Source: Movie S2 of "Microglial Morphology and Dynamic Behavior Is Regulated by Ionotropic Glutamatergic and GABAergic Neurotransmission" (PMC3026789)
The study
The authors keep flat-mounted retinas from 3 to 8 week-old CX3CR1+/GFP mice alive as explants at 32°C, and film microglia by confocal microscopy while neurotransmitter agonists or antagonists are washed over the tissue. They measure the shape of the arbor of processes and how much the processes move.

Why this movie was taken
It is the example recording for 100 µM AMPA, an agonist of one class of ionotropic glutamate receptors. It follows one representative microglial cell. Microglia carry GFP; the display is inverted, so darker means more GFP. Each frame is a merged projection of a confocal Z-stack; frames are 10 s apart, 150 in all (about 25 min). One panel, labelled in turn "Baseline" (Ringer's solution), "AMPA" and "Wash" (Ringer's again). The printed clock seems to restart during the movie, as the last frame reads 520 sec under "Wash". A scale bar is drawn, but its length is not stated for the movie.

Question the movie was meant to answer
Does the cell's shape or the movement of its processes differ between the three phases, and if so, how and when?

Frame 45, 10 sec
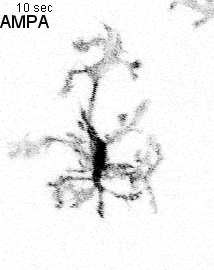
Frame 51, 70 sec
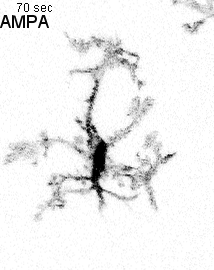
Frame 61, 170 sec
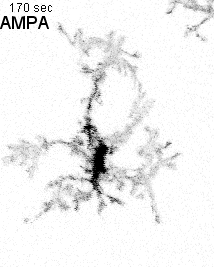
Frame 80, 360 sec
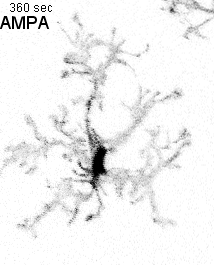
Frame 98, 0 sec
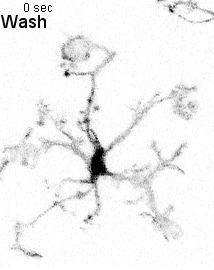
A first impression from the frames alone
AMPA drives sprouting that reverses into pruning and distal sheets while the agonist is still present. The microglial cell roughly doubles its tip number by about 290 sec of AMPA. It then sheds twigs near the soma and spreads sheets, fans and a disc at the distal ends, all before wash begins. A steady drive would predict a plateau. Inference: receptor desensitisation, a decaying neuronal or purinergic relay, or a switch from branched filopodial growth to lamellar actin (for example a shift in Rho-GTPase balance). The sequence is visible, the cause is not.

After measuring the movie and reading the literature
Microglia branches overshoot, then thin, during AMPA
In the one AMPA-treated retinal immune cell filmed, branch tips roughly doubled and then fell by about a quarter while the drug was still flowing, with twigs lost near the cell body as long processes kept reaching outward; one cell given ATP directly also overshot in tip number.

This rests on one AMPA-treated cell with no vehicle movie, and the cause is untested. Within that limit, the first reader was right that the cell does not hold a plateau, but 'reversal' and 'distal sheets' overstate what happens.

Tips rise from about 36 at the AMPA label to 81 at 300-350 s, then fall to 60 before wash. The fall appears in 8 of 8 threshold and smoothing settings, by 9-25%, and the rise is 1.6-2.4 fold. Fading is not the reason: dimming the peak frames raises the tip count. The loss is local. Skeleton within 45 pixels of the soma drops from 484 to 339 pixels under AMPA, back to about its early-baseline value. Farther out, length shows no late trend, territory keeps growing (28.7k to 32.2k pixels), and movement stays high. The cell becomes sparse and far-reaching; it does not return to its starting shape.

The sheets are mixed. A disc appears from about frame 77 but lasts through wash. Other veils were present in baseline, when the measured sheet fraction was higher. A lamellar switch of the whole arbor is not supported.

Several results count against a drug reading. In the second half of baseline the cell was already spreading, adding tips and moving more. Total skeleton gain vanishes at the strictest threshold. So spontaneous remodelling remains a serious rival.

Among the four other stimulated cells, one overshot clearly: with 1 mM ATP flowing throughout, tips went from 23 to 79 at 180 s and 54 by 540 s, from a flat baseline. Bicuculline was weak (25, 43, 37), and both NBQX+ATP cells did not overshoot. Proximal thinning was absent in the two of these that I measured. Since ATP bypasses the neurons, AMPA-receptor desensitisation or a fading relay is not required (inference), though not excluded. Adaptation at or beyond extracellular ATP fits the paper's suramin block, its quickly decaying ATP current, and the slow decay of ATP-evoked K+ current in brain microglia, tau about 54 s. ATP breakdown to adenosine and limited membrane stay open.

The paper reports growth under AMPA but takes three consecutive frames per phase. Figure 3A's AMPA still looks like the peak by eye, about frames 78-82, and the next still is from wash, so a reader would credit the sparse shape to wash although thinning began about three minutes earlier. What is new is only that time course. Its main value is practical: in this cell, the size of the AMPA effect depends on when it is sampled.

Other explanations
1. Spontaneous remodelling or maturation of this compact cell (30%). For: hull, tips, proximal length and motility already rising in frames 24-43; spreading continues into wash. Against: tips climb fastest after 60-120 s of AMPA (44 to 58); the ATP cell overshot from a flat baseline. Needs a vehicle movie.
2. AMPA-receptor desensitisation or fading neuronal relay (10%). For: could explain decline under agonist. Against: not needed given the ATP movie; desensitisation is much faster than minutes (established knowledge); motility barely falls. Not excluded for this cell.
3. Switch to lamellar actin / Rho-GTPase (5%). For: disc and fans late in AMPA. Against: veils precede AMPA; sheet fraction higher in baseline; disc outlasts AMPA; no actin probe.
4. Imaging artefact (10%): fading, focus, Z overlap, threshold. For: total signal falls 31% from frame 1 to wash start; total skeleton is threshold-sensitive. Against: fade control, smooth joins, same direction in 8 of 8 settings, loss visible by eye.

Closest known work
Nearest: PMC3026789 (opened; source): same cell, drug and sprouting. Left as new: the within-AMPA time course, i.e. tip loss and proximal thinning before wash.
PMC5783715 (opened at passages): microglial K+ current evoked by ATP decays under prolonged ATP (tau about 54 s); blocking its channel THIK-1 reduces ramification. Same: adaptation to sustained ATP. Differs: hippocampus, current not shape, no sprout-then-prune.
PMC13296839 (opened at passages): local ATP makes processes extend toward the pipette and others retract over about 20 min; finite-membrane hypothesis. Differs: directional source, retraction on the side away from it.
PMC2857828 (opened at passages): local AMPA at 1-10 mM did not change spinal microglia, ATP did. Differs in delivery, tissue and outcome; speaks against a general AMPA effect.
PMC5380357 (abstract only): enzymes that turn ATP into adenosine control ramification; a lead only.
PMC4881984, PMC11208608 (abstracts only): hyperactivity or ATP alters microglia on other time scales.

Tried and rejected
Whole-arbor reversal: rejected, hull grows and distal length holds. General rise in sheets: not supported by opening fraction, though that measure also counts bushy clumps in baseline. Fading as cause of tip loss: rejected by dimming peak frames. Splice at label change: rejected. Signal-scaled threshold: same rise and fall, 71 to 52. Not done: matching Fig 3A to a frame by computation; proximal/distal split in S5 and S6; independent manual tip count. Nine searches found no time-resolved sprout-then-prune under sustained AMPA or ATP, but they cover only open titles and abstracts.

